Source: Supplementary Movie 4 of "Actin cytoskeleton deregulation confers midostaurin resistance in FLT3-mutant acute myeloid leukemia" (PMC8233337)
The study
The authors made midostaurin-resistant lines from human acute myeloid leukemia cells carrying FLT3-ITD (MV4-11 and MOLM-13) by raising the drug dose stepwise to 50 nM. They compare these with the drug-sensitive parental cells in signalling, actin, stiffness, drug response and attachment to bone marrow stromal cells.

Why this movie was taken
It is one of a set of co-culture films in which the plate is shaken by hand or otherwise (method not stated) while cells are viewed. Here midostaurin-resistant MV4-11 cells are on a layer of the human mesenchymal stromal line HS-5; companion films show sensitive cells and resistant cells given a RAC1 inhibitor. The methods describe seeding leukemia cells onto the stromal layer for 24 h in serum-free medium. Single panel, greyscale transmitted light, no fluorescent marker, no labels saying which cell is which. No clock or scale bar is visible; frame interval and the timing of the shaking are not given.

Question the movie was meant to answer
How do the leukemia cells behave on the stromal layer when the plate is shaken?

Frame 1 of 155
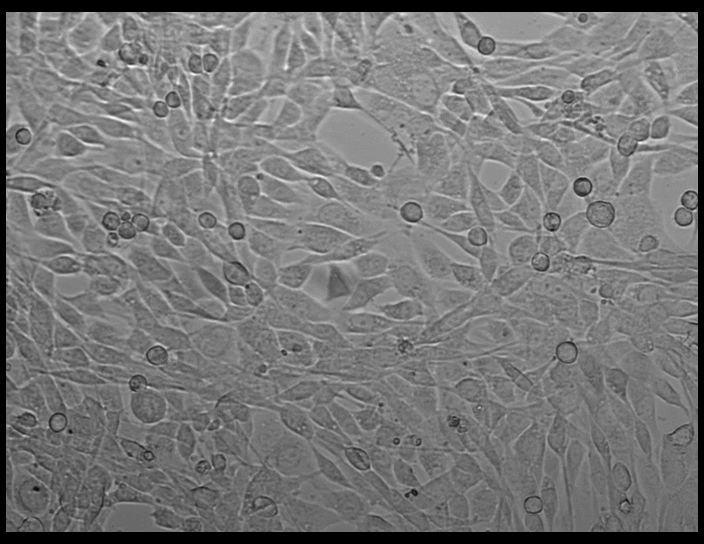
HS-5 stromal cells form a nearly confluent sheet here, their spindle-shaped and polygonal bodies packed into aligned swirls with only a few bare gaps. They stand in for the marrow stroma that shelters leukemia cells. The small, round, sharply outlined cells scattered over them, singly or in groups of two to four, are probably the midostaurin-resistant MV4-11 cells, which normally grow in suspension and stay round. Without a marker, some of the larger round cells could instead be stromal cells rounded up for division, and the shrunken or granular bodies are probably dying cells or debris.

In marrow, leukemic blasts generally hold on to stroma through integrins such as VLA-4 binding VCAM-1 and fibronectin, helped by CXCL12 signalling through CXCR4. RAC1-driven actin assembly can strengthen such contacts, which is why a companion film inhibits RAC1.

Shaking moves the medium over the sheet and drags on the round cells: firmly bonded ones should stay with their stromal neighbours or rock in place, while loosely settled ones should roll or drift away. At this moment nearly all the round cells lie over stroma, a few beside it, but a single still cannot distinguish adhesion from simple settling. Their behaviour under flow will be the test.

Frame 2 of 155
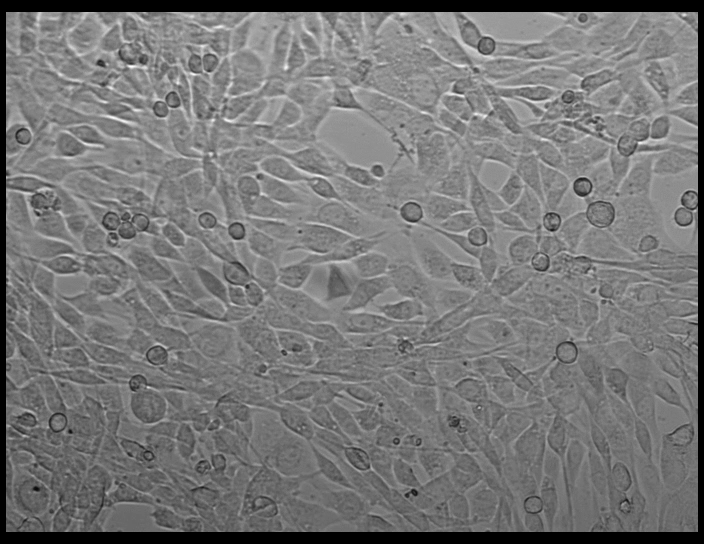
The co-culture did not visibly change over this single frame step: each round, presumed MV4-11 cell sits against the same HS-5 neighbours as before, including the pairs and small clusters, and the stromal sheet has kept its shape.

That stillness does not yet show adhesion. Even a cell merely resting on the layer under its own weight would stay put if the medium were not moving, and nothing in this step, such as loose debris sweeping past or round cells rocking, shows that flow has reached the sheet. The interval is also unknown and may be only a fraction of a second, too short for crawling or for actin-driven shape change to show. The step therefore serves as a resting baseline, with cell positions against which any rocking, rolling or detachment can be judged once the medium visibly moves.

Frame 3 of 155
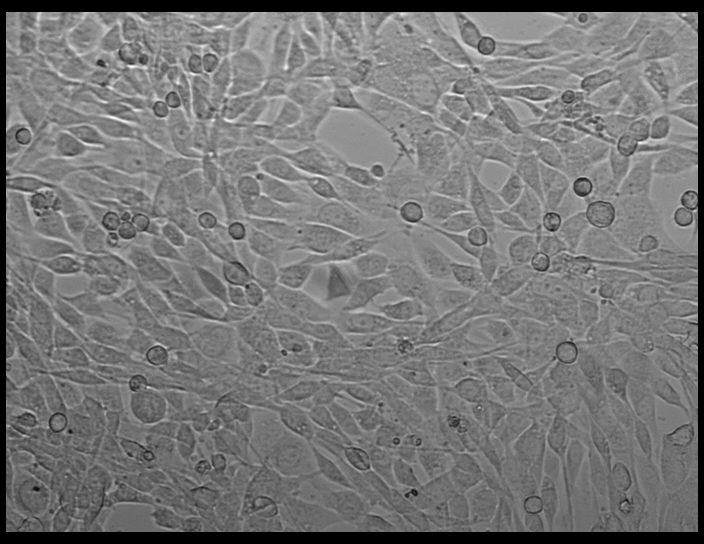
The co-culture again shows no visible change: the round, presumed MV4-11 cells keep their places against the same HS-5 neighbours, and even the free-looking granular bodies stay put, so there is still no sign of medium moving across the sheet. The resting baseline now spans three frames, and it still cannot separate bonded cells from cells that have merely settled.

One feature will help once flow arrives. Most of the round cells lie over stromal bodies, but a touching pair sits in a bare gap at the edge of the sheet, with little or no stroma visible beneath it. If contact with HS-5 is what holds the leukemia cells, that pair should probably move more readily than those on the layer, unless it is stuck to the plastic or to matrix the stromal cells have laid down.

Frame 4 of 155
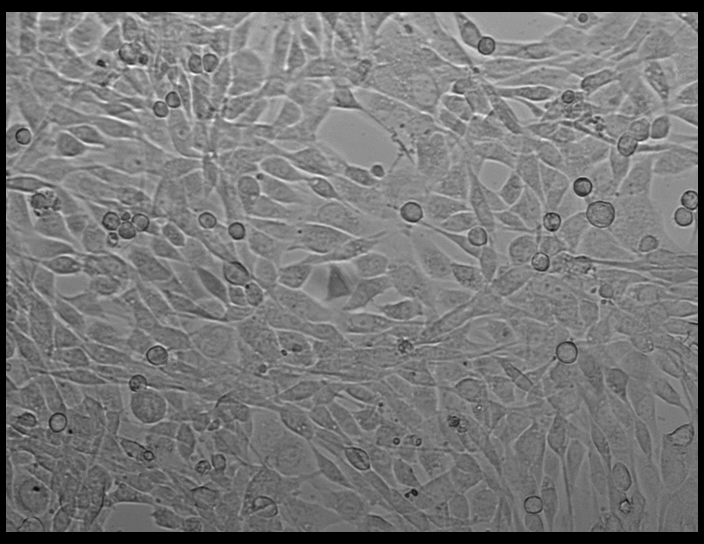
The co-culture is still at rest: every round, presumed MV4-11 cell keeps its place against the same HS-5 neighbours, the pair in the bare gap has not shifted, and the stromal outlines are unchanged. With no rocking and no drifting debris, there is still no evidence that the round cells have been loaded by flow, so their holding still says nothing yet about bond strength.

One round cell on the sheet a few cell diameters from the gap that holds the pair is about one and a half times as wide as those around it, with a paler, grainier interior. It is probably a stromal cell rounded up for division, though a large leukemia cell is possible. Dividing adherent cells usually stay tethered by retraction fibres and remaining integrin contacts, so if this one holds under shaking, it should not be counted as leukemia-cell adhesion.

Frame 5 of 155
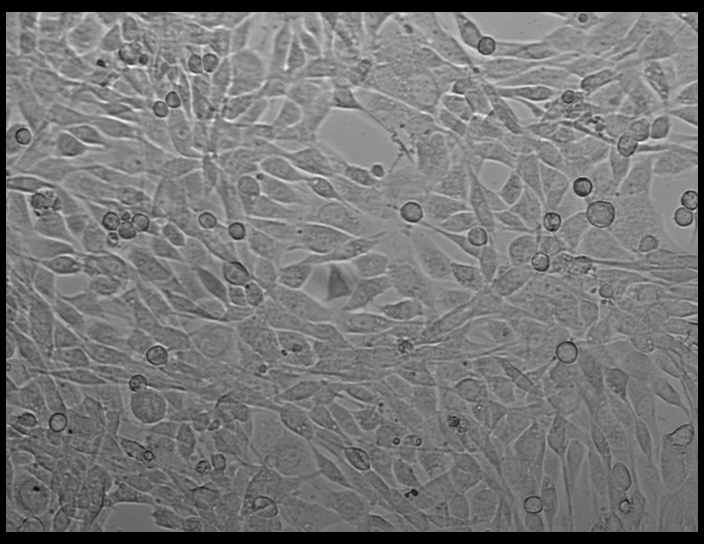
The co-culture remains at rest: the round, presumed MV4-11 cells keep their positions and outlines against the same HS-5 neighbours, and the granular bodies beside them have not drifted. With no visible sign of drag from the medium, the baseline simply extends to five frames and still says nothing about bond strength.

One round cell near the middle of the sheet sits at the tip of a slender process that widens into a spindle-shaped HS-5 body, and a short, beaded thread lies on its opposite side. This may be a leukemia cell resting on a stromal extension, where it would have only a small area for adhesion. Alternatively, it may be a stromal cell that has rounded up and left retraction fibres, which would tether it regardless of any leukemia–stroma bond. Whether it pivots around that process or stays fixed under flow could help, though without a marker its identity would remain uncertain.

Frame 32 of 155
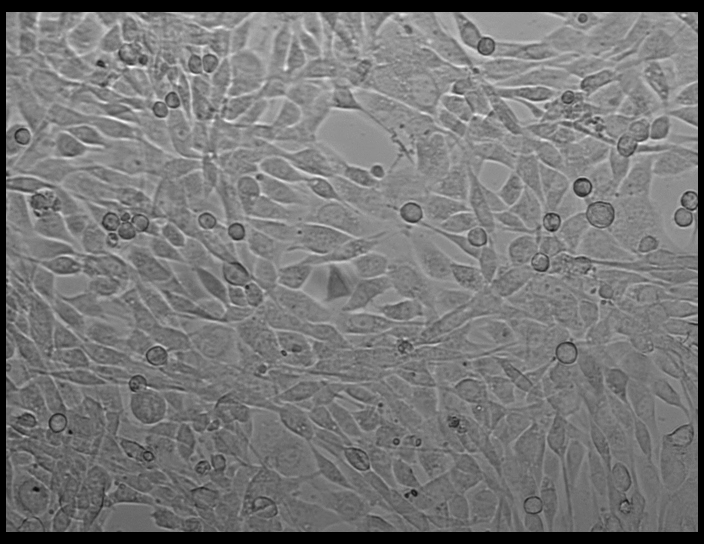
Shaking appears to begin within this interval. The co-culture stays at rest to about frame 20; from frame 21 the whole field starts to jitter by a barely resolvable distance, most likely because the plate is being moved, and an isolated round, presumed MV4-11 cell at the edge of the view begins to rock back and forth by about 3% of its diameter against stroma that stays fixed. That independent rocking is the first sign that moving medium is pulling on a cell.

Every other round cell I can follow, including the tight cluster of four or so and the cell at the tip of the slender process, stays with its HS-5 neighbours without resolvable rocking. The pair in the bare gap and the small granular bodies hold equally well, so retention is not yet specific to stromal contact.

The rocking cell is probably joined to the layer by a smaller or softer contact than its neighbours, though a more exposed position could do the same. No cell crawls, spreads or blebs and the large pale cell forms no furrow, so the interval probably covers only seconds.

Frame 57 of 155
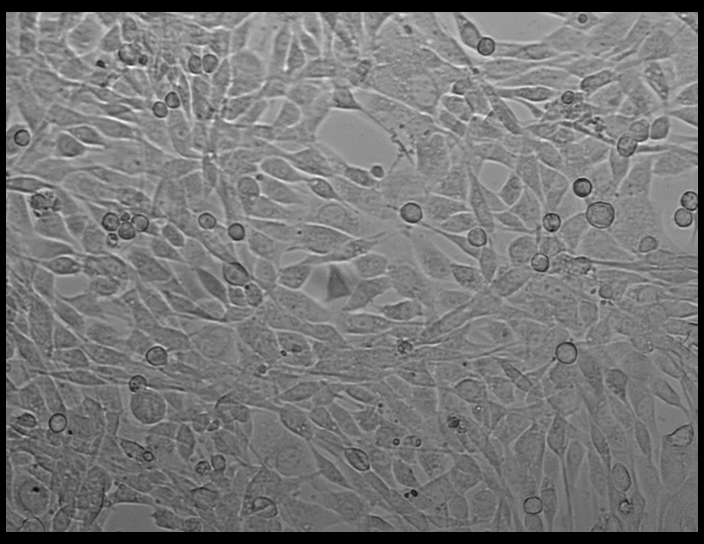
The isolated round cell at the edge of the view keeps rocking against fixed stroma, by up to about 5% of its diameter and roughly once every three to four frames. The spot it rocks about also creeps by about 4% of its diameter in one direction. A freely settled cell would probably roll on with each stroke, so partial recovery fits a compliant attachment in which some bonds slip or reform, although sitting in a hollow of the layer could also return it.

A tiny faint speck on the stroma, far smaller than a cell, also travels about a third of a round-cell diameter. If it is loose debris, it is being swept along by the medium; a granule moving inside a stromal cell is the alternative.

The other presumed MV4-11 cells keep their HS-5 neighbours. The cluster of four or so keeps its packing and its small granular companion, with no separation or rolling. The pair in the bare gap shifts by no more than about 1% of a diameter, so contact with HS-5 gives no visible advantage. The motion is too unlike RAC1-driven remodelling to say anything about actin.

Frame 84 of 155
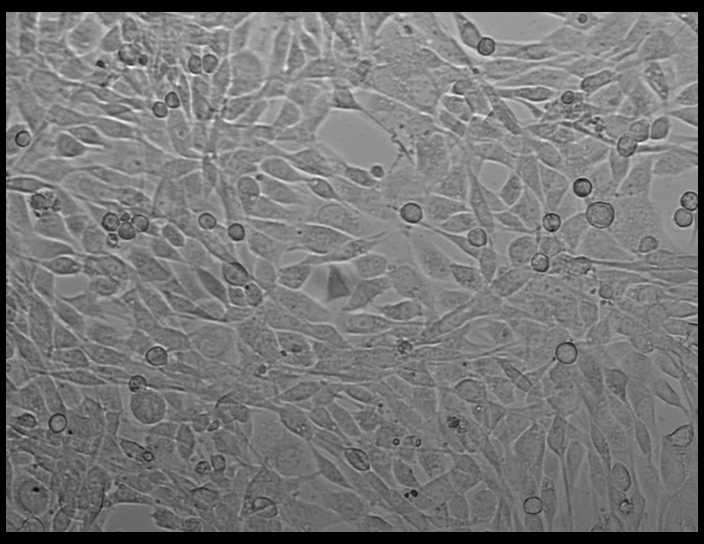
Moving medium is still loading the layer past the film's midpoint, and nearly all the presumed MV4-11 cells resist it. The isolated cell at the edge of the view goes on rocking at the same rhythm, and its mean position has crept a little further, still by only a few percent of its diameter, so its contact yields without letting go.

The tiny speck on the stroma moves on by about another half of a round-cell diameter, in small back-and-forth steps. This makes loose debris pushed by the strokes more likely than transport inside a stromal cell, though the latter is not excluded.

The other round cells, including the touching pairs and the tight cluster, keep the same HS-5 neighbours, and the sheet has neither retracted from its gaps nor closed them. No loose cell crosses the layer, as unattached cells probably would; earlier washing could have removed them. The pair in the bare gap also holds, so retention is still not specific to contact with stroma. Firm adhesion of most cells now fits better than resting in still medium, but the force remains unknown.

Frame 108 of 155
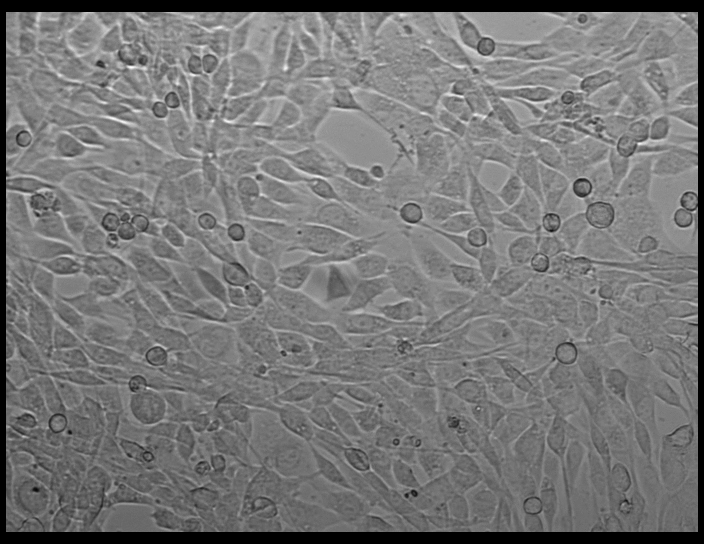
The isolated rocking cell now yields in a new direction: the spot about which it rocks stops creeping along its earlier path and moves sideways by about 3% of its diameter, while the rocking keeps its rhythm. A turn like this could mean that bonds on one flank have slipped and others now hold it, or that the medium is pulling along a slightly different line. It has not rolled or lifted away.

The other presumed MV4-11 cells keep the same HS-5 neighbours, and the tight cluster retains its packing and its small granular companion. Their outlines stay equally sharp and they show almost no rocking, as expected of close contacts over a broad area rather than a few slack tethers. The tiny speck moves on only slightly, so it may have met a ridge or a stickier patch of stroma.

The pair in the bare gap has not visibly moved, so stromal contact still confers no visible advantage. The large pale cell has neither furrowed nor flattened. The cells are staying put under at least some flow, but how much force they withstand is unknown, and RAC1's part cannot be judged from this film alone.

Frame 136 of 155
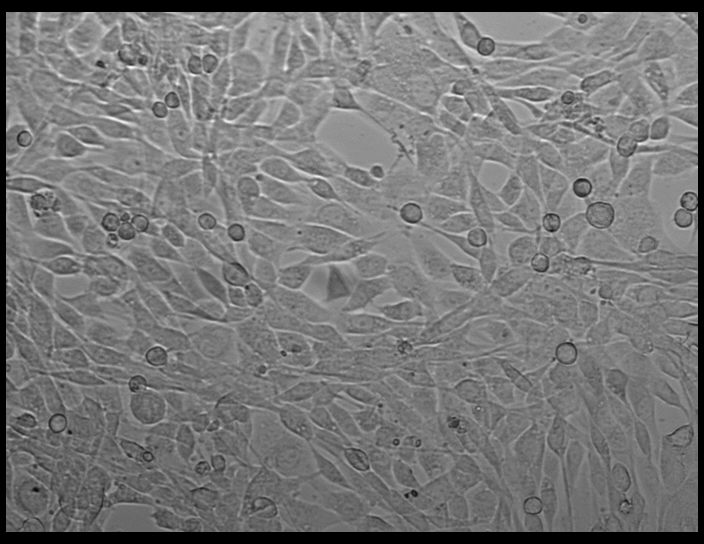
The isolated cell at the edge of the view still rocks in the same rhythm and creeps sideways by about another 2% of its diameter, moving relative to stroma that stays fixed beneath it. The contact continues to give slowly without failing.

The other presumed MV4-11 cells keep their HS-5 neighbours, and the tight cluster and touching pairs hold their spacing. A few, such as an isolated cell lying near the cluster, have crept by around 1% of a diameter, close to the limit of what can be resolved. One other round cell near the large pale cell trembles faintly in step with the rocking one, which suggests that the same strokes reach cells far apart.

The whole field also jitters slightly together in a similar rhythm, so the plate is probably still being shaken, but gently. Cells already lost before recording cannot be counted. The pair in the bare gap still holds to within about 1% of a diameter over the interval, which prevents attributing retention specifically to stromal bonds, and any role for RAC1 depends on the companion films.

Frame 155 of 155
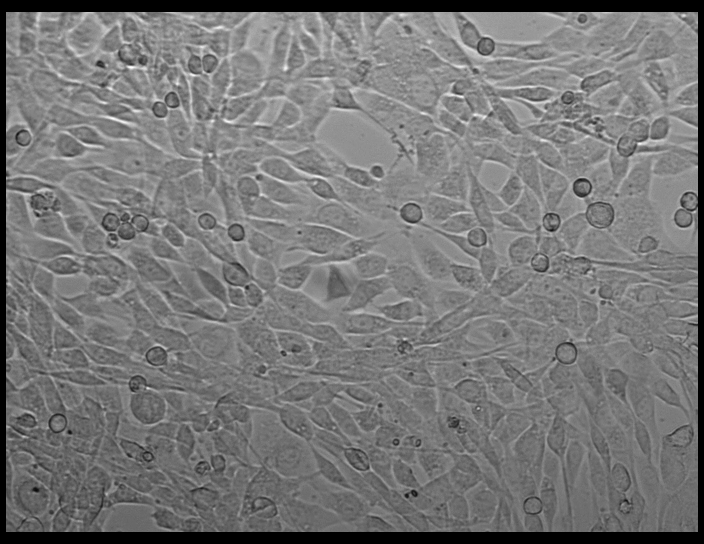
The co-culture ends with the round, presumed MV4-11 cells still beside the same HS-5 neighbours, and none has detached, rolled away or regrouped. The isolated cell at the edge of the view makes its widest swings here, up to about 7% of its diameter, yet its mean position does not advance. A contact that swings further without giving more ground is still holding. In all, it has moved about a tenth of its diameter since the start.

The tiny speck on the stroma ends slightly further on, about one round-cell diameter from where it began, so some drag probably reaches the layer even where the cells do not move. That makes the stillness of nearly all the other round cells more informative than rest alone would be, and it fits firm adhesion.

The pair in the bare gap stays too, having shifted by about 3% of a diameter over the film, so a need for HS-5 contact is not shown. The force is unknown, and whether resistance or RAC1 matters rests on the companion films under matched shaking.

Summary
HS-5 stromal cells form a nearly confluent sheet, and small round cells, probably the midostaurin-resistant MV4-11 cells, sit over it. Leukemic blasts generally hold to stroma through integrins such as VLA-4 binding VCAM-1 or fibronectin (PMC3259714), with actin supporting the contacts.

To about frame 20 the co-culture is at rest. From frame 21 to the end the whole field jitters very slightly about every three to four frames, most likely from shaking. One round cell near the edge of the view rocks in a similar rhythm, by about 5% of its diameter, against fixed stroma. It creeps first one way, then from about frame 85 sideways, about a tenth of its diameter in all, and never travels; its rhythm does not change. A second cell trembles faintly in step. A tiny speck, probably loose debris, creeps about one cell diameter across the stroma. The other 26 round cells or bodies followed stay within about 4% of a diameter. None detaches, rolls away or regroups, and the sheet holds its shape.

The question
When the plate is apparently shaken, the resistant leukemia cells stay on the stromal layer (frames 21 to 155): one rocks clearly about a nearly fixed spot and almost all others scarcely move. The companion films look different. In the sensitive film more than ten round cells swing widely, some by about half a diameter, though those followed stay attached. In the RAC1-inhibited film a handful swing or shift by up to about a quarter of a diameter, while most hold still. This order fits firmer adhesion of resistant cells that partly needs RAC1. But shaking was not matched: the rhythm is similar, while the field jitters about eight times more in the sensitive film and three times more in the inhibited one than here. Force is unknown, identities are unmarked, each condition has one film, and cells lost before recording are unseen. The pair in the bare gap also stays, so stromal contact is not shown to be required.

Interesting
The edge cell rocks and slowly creeps, with a turn in direction. This could mean a compliant tether that stretches and recovers while some bonds slip or reform. The motion is clear, the mechanism a guess. Calibrated oscillating flow with VLA-4 blockade or RAC1 inhibition, while tracking amplitude and creep, would test it.

The touching pair in the bare gap stays through the film, shifting by only about 3% of a diameter. It may hold to matrix laid down by HS-5, or to plastic, since serum-free medium leaves fewer proteins to block the surface. Retention is well supported, the cause is not. Fibronectin staining, and flow over decellularised matrix and blocked plastic, would separate these.

Some round cells have sharp dark outlines, while others look dimmer and appear flush with the sheet. The dimmer ones could be leukemia cells that have crept beneath stroma, as AML cells can through CXCR4 and VLA-4 (work cited in PMC3259714), or rounded stromal cells. I have low confidence. Confocal stacks with CD45 staining and labelled HS-5 would show identity and depth, and whether sheltered cells rock less.

